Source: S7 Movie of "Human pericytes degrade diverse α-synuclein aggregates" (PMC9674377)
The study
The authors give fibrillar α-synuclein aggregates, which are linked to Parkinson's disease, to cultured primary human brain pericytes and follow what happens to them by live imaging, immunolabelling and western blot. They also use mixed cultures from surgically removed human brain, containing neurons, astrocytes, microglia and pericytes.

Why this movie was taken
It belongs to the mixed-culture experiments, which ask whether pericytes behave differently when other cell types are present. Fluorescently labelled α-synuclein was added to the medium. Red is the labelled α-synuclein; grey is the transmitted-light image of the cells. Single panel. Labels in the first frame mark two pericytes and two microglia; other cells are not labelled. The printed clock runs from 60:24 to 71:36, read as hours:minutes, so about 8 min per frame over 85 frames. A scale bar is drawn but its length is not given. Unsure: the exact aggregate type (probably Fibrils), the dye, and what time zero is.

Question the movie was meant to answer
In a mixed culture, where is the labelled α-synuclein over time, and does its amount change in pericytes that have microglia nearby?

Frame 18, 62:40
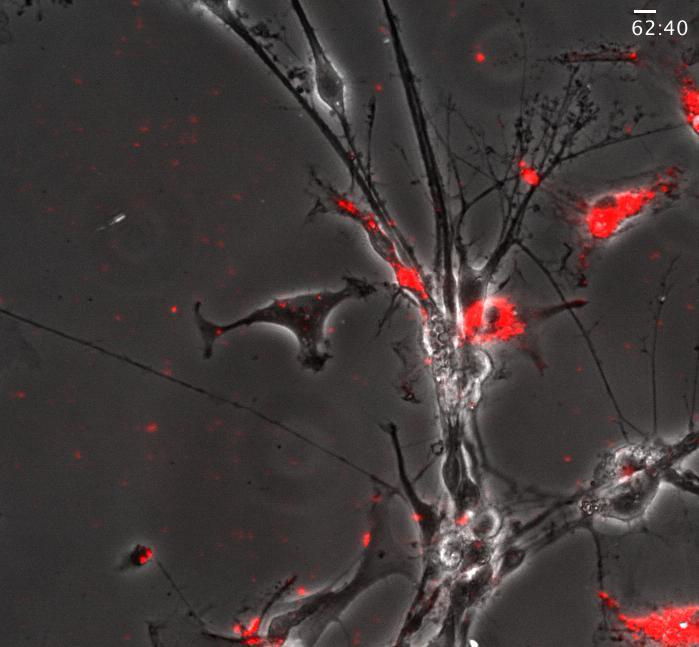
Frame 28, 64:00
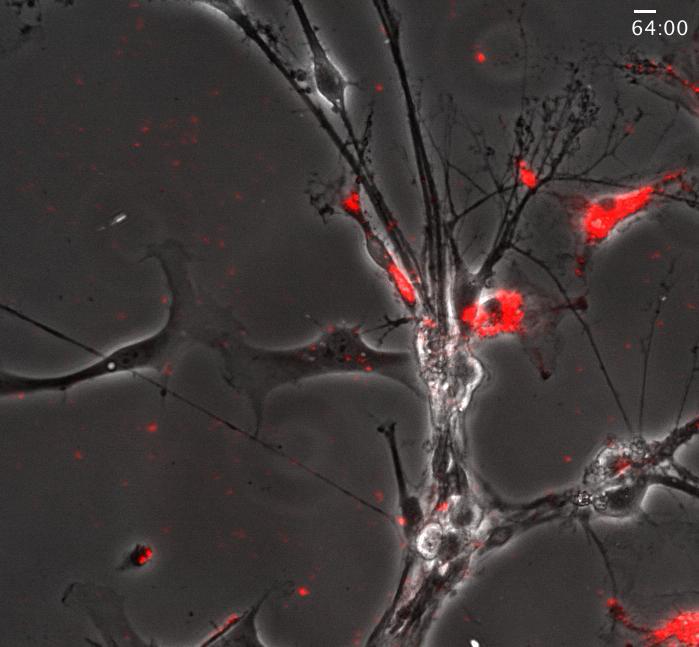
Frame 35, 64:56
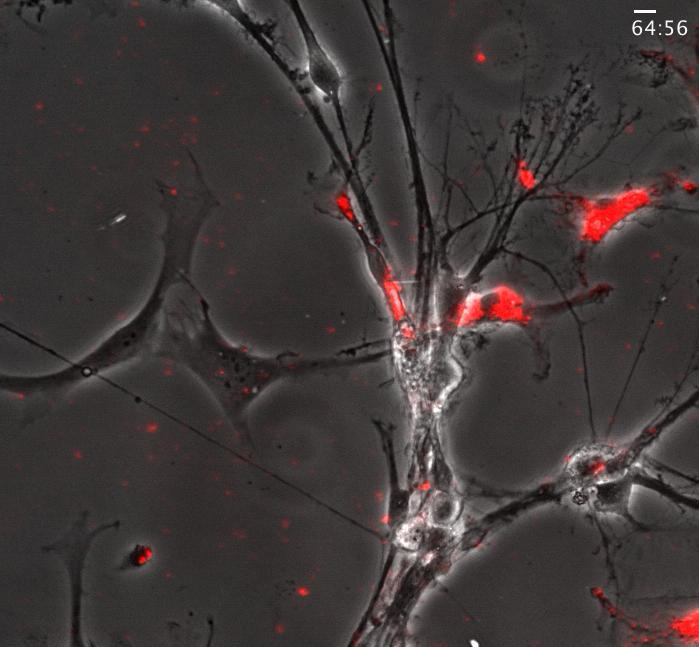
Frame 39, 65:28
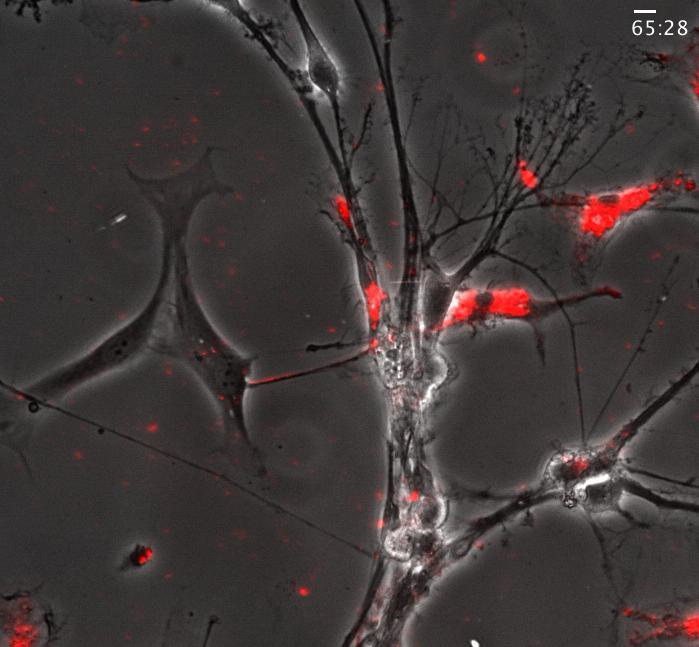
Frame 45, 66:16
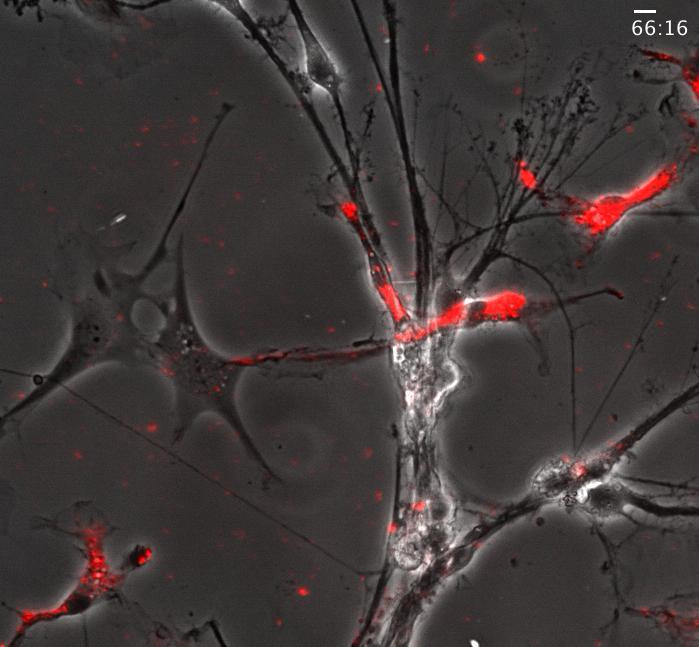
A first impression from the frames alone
The marked microglia changes from a round, radially ruffled cell to a lasting elongated form just as the pericyte's arm reaches across the bundle. Seen: the microglia is round with its label around a dark nuclear region until about 64:00. The pericyte's arm crosses the bundle, and a dark extension appears beneath the microglia around 64:32. From about 64:48 the microglia is elongated across the bundle with label in two lobes, and it stays elongated to the end, hours after the pericyte has gone. Inference: brief contact, or the pull transmitted through the bundle, may have triggered a durable polarity switch. It is one cell and one coincidence, so spontaneous polarization is possible.

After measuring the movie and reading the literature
Microglia elongates as a pericyte arm passes
One brain immune cell changed from round to a lasting stretched shape within about an hour of a neighbouring pericyte's arm reaching it, but other such cells stretched without that contact or were touched without lasting change, so the touch cannot be called the trigger.

The missing test comes first: whether pericyte contact causes microglial elongation cannot be settled here, because nothing was perturbed and pericytes carry no label of their own. What follows concerns one cell and one event.

A microglia packed with labelled alpha-synuclein sits against a bundle of processes. Its shape change is real. For 28 frames its aspect ratio averages 1.5. It first exceeds its earlier range at frame 32 (64:32), reaches 2.6 at frame 34 and stays above 3.4 from frame 40 to the end, about six hours later. Static debris does not move over the change, and transmitted light shows it too.

The pericyte's arm appears on the microglia's side at frame 31, its tip abuts the microglia's lower process at 32-33, and it has gone by 34. Two details weaken a trigger. The far ruffle was already narrowing at 28-29, and the same cell had lengthened reversibly at frames 9-15 with the pericyte well away. A pull through the bundle is a poor main cause: the cell narrowed at 31-34 while the bundle was steady, and it did not shorten when the bundle recoiled.

Counting contacts in this movie, a lasting change followed one of four, on three cells. A neighbouring bundle microglia lengthened beside the pericyte but relaxed. A lower-left microglia narrowed while touching the other pericyte, but the border cuts it off. These two lean towards an effect of contact. Against that, the top-right microglia lengthened to 4.3 and relaxed with no pericyte contact seen.

In the companion movie S6, sustained round-to-elongated changes are common: 15 in 287 round cell-hours or 26 in 263 by two segmentations, roughly a 5-10% chance per hour. These rates are rough, since the detector recovers the S7 event only partly. One S6 microglia stayed mostly round for over 18 h beside passing spindle cells, and another lengthened along a bundle with no obvious pericyte arm. In other events spindle cells were close by.

Afterwards a red process extends across the bundle, meets the pericyte at frames 39-47 and retracts once it leaves. Its label is continuous with the marked cell at 43-47. This fits a response to touch or ordinary exploration.

The source text and Fig 6 report uptake by cell type, not microglial shape. Pericyte-associated microglia are the nearest known case. I judge this ordinary plasticity, with a contact-triggered switch at about 20%.

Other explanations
1. Contact-triggered polarity switch (about 20%). For: arm tip abuts the microglia's process at 32-33; lower margin becomes a smooth arc; a red process then grows back along the arm's route; narrowing during contact in two other S7 cells. Against: the ruffle began narrowing at 28-29, before the arm is visible on that side; abutment at 25-26 did nothing; lasting change after 1 of 4 contacts; elongation without contact in two S7 cells. Untested: controlled contact.
2. Pull through the bundle (about 10% as the main cause). For: the bundle jumps about 20 px at 34-37 while the long axis grows from 85 to 103 px. Against: AR rose from 1.98 to 2.56 at frames 31-34 with the bundle steady, although the bundle had drifted 15 px over frames 24-30; after recoil at 39-42 AR stayed 3.5-3.9 and the left end did not return. Untested: direct pulling.
3. Artefact (under 5%). Specks are static and transmitted light shows the change; merging with the neighbouring microglia affects only late values.

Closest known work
Nearest: PMC10952742 (opened, passages), pericyte-associated microglia in mouse and human brain, some curved around pericytes, fewer than half still adjacent over 28 days. Same cell pair; differs in that the passages read give fixed tissue and day-scale imaging, with no elongation after contact. Left as new: one minute-scale coincidence of pericyte-arm contact and lasting microglial elongation.
PMC4585148 (opened, passages): microglial shape depends on gel stiffness; no pericytes.
PMC4917827 (opened, passages): bipolar/rod-shaped microglia on scratched laminin; same shape, different cue.
PMC8527836 (opened, passages): microglia form connections that pass alpha-synuclein; not pericyte contact.
PMC5322400 (abstract only): nanotube transfer in human pericytes. PMC5145874 (abstract only): bipolar elongation of BV2 microglia in time-lapse.

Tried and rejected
Largest-object AR rejected after frame 29 because the label lobes split; replaced by pooled moments. Scratch template failed for drift, so static specks were used. First gap-closing S6 run gave nothing; rerun in a check. Bundle pull as the main cause rejected on timing. Contact-versus-elongation in S6 not run: pericytes are unlabelled and crowd most microglia. Red-channel view still contains the transmitted-light image, so it cannot fully separate the two bundle microglia. Searches found no report of pericyte contact triggering microglial elongation, in titles and abstracts only.

